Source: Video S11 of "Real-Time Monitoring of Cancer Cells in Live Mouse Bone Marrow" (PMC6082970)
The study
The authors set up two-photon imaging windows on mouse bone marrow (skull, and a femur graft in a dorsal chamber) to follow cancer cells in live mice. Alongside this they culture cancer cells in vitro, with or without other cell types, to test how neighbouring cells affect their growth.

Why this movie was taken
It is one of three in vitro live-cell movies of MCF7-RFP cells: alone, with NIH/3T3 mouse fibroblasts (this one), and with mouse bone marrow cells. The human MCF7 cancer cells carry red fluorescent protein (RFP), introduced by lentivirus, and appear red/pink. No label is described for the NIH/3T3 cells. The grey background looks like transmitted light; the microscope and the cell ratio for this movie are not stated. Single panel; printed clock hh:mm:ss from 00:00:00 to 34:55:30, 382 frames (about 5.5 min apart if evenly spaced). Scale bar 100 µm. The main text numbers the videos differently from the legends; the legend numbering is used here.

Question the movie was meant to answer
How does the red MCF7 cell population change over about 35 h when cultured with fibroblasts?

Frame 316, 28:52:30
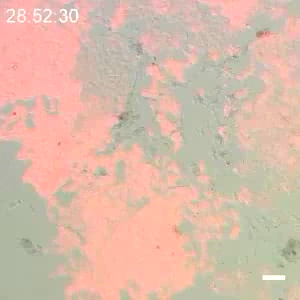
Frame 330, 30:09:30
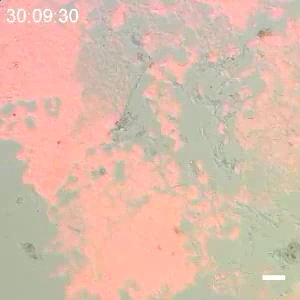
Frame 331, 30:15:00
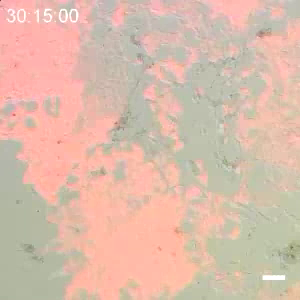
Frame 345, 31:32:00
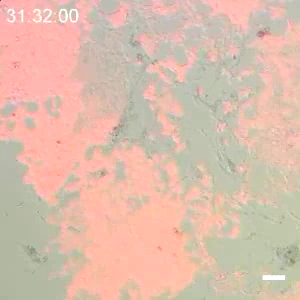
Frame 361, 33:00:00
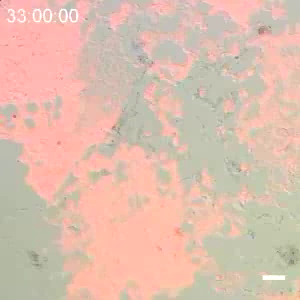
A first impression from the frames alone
Gaps become rounded in several separate islands during the same late period. Seen: irregular slits inside the left island become discrete round holes; the upper sheet opens into large rounded holes; the satellite cluster's lobe curls into a hook around a gap; the right island becomes lacy and coarsely granular. All of this falls mainly after about 28–29 h, when RFP area stops rising. Inference: shared timing in unconnected islands suggests a common change, such as higher contractility, depleted or acidified medium, accumulated light dose or weaker adhesion, rather than only local fibroblast pushing. Tissue retracting under tension from weakly adherent substrate, like dewetting, would give rounded holes. The companion MCF7-only field was still gaining area at 32 h, so a coculture-dependent cause is possible but unproven.

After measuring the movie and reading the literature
Rounded gaps in cancer-cell islands, cause unclear
Late in one culture of breast cancer cells with fibroblasts, five islands really do show rounded gaps and all stop gaining area at about the same time, but the gaps themselves appear over many hours, so one shared trigger is neither shown nor ruled out.

In this 35 h culture of red MCF7 cells with unlabelled fibroblasts, 5 of 7 regions measured contain rounded gaps by the end. They are real: the movie shows them, and the authors' sharper RFP-only picture of the same field shows them better (Fig. S3D). One upper-sheet hole became as smooth as bare dish, so cells probably left rather than dimmed.

Whether they share a trigger cannot be told. The decisive tests are missing: raw red signal, labelled fibroblasts, force or myosin measurements, and a second field.

Against one synchronous event: fitted half-times at 8 hole centres run from 24.5 to 30.9 h, with 5 of 8 after 28 h, and the satellite hook forms by 24-26 h. Judging only holes present at the end makes loss look late; stopping at 22 or 28 h also places it 3.8-10.9 h before the stop. Loss rate rises clearly late in only 1 of 5 islands, the upper sheet. Two neighbouring regions lose almost nothing (0.1% and 1%, against 22%). Round gaps also exist at 0 h and soon close.

For a shared change: gain of red area falls at about 27-29 h in 5 of 5 islands, loss then exceeds gain in 4 of 5, and more area ends up lost in 4 of 5. At two of five thresholds the round-hole count also rises at 29 h. Saturating red and a brightening background could exaggerate this; I did not correct for it.

Nor do the gaps all behave alike. Left-island slits divide into round holes, and one of three clearly shrinks, but the left region as a whole still loses red late. Upper and lower holes open in tissue that was red. Movement supports this split at only 3 of 8 centres.

MCF7 cells alone mostly fill their gaps, though they show some round ones, and one of two counts finds no difference. Bone-marrow coculture forms no sheets. A fibroblast role is untested.

My preferred reading, about 45%, is local gap smoothing plus local sheet opening; a common late change is about 30%. The nearest opened paper shows contractile hole opening in smooth-muscle sheets, and spontaneous holes and gap rounding are known in epithelia. What is left as new is one example in a cancer/fibroblast mixture. The paper pictures the holes in Fig. S3D but plots only fluorescence and, in the passages read, does not mention them.

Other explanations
1. A common late change (medium, light dose, contractility, adhesion, or simply loss of room to spread), about 30%. For: gain falls at about 27-29 h in 5 of 5 islands, loss exceeds gain after it in 4 of 5, and endpoint-lost area rises in 4 of 5; red area flattens near 0.53. Against: hole times spread; clear late rise in loss rate in 1 of 5; two neighbouring regions spared, though local thresholds could explain sparing. Background tint mostly shifts at 7-17 h and then stays, so no visible medium-colour step at 28 h (phenol-red reading is inference).
2. Fibroblasts push or pull gaps open as main cause, about 12%. For: dark strands border the upper sheet and right island. Against: unlabelled; no visible strand at the left holes.
3. Display effect produces much of the pattern, about 8%. For: saturation, brightening, compression blocks. Against: sharper RFP-only figure shows the holes; it cannot test timing.
4. Local death or detachment, about 5%. For: coarse refractile granularity in the right island at 31-35 h. Against: no shedding was followed.
Dewetting from weakly adherent substrate is one possible mechanism under 1 or the main reading; untested.

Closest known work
Nearest opened: PMC10008632, smooth-muscle sheets in which contractility opens holes, followed by dewetting-like retraction. Same: holes open in a cell sheet. Different: one cell type, full retraction to clusters, mechanism measured. Left as new here: only a cancer/fibroblast example in one field, cause unmeasured.
PMC13469578 (opened): model, with cited MDCK experiments, of spontaneous holes that heal or persist, favoured by low friction or soft substrate; no friction data here.
PMC4309897 (opened): keratinocytes close patterned non-adhesive circular gaps by actin cables; resembles left hole 1 only.
PMC2374484 (opened): MCF-7 on confluent 3T3 grow as tight clusters with no visible intercellular space; same cell pair, different seeding, holes not followed.
Not opened (abstracts only): PMC5640679 (fibroblasts pull basement membrane into gaps), PMC11525174 (monolayer rupture).

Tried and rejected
- Round-hole census: number rises gradually from about 15 h at most thresholds, but at threshold 25 it goes from 4.2 to 8.8 round holes between the 26-29 h and 29-32 h blocks, and at 35 from 4.6 to 7.2, which favours a late change; at 18 (6.25 to 6.4) and 45 (3.4 to 3.3) it does not. Very small holes have inflated circularity.
- Empty-patch census: S11 peaks at 28-30 h and does not keep rising; unmatched optics and fibroblast debris.
- Minimum/maximum loss count gave zero even at visible holes; discarded, replaced by 2 h block means that do detect upper-sheet loss.
- Satellite hook: curved lobe already near frames 260-280 (24-26 h), before the claimed window.
- Left hole 1's centre was low in red at about 16-20 h, refilled at 22-27 h and emptied again at about 29 h, so at that pixel it is not one continuous old gap, although tissue drift is possible.
- Medium colour: no step at 28 h.

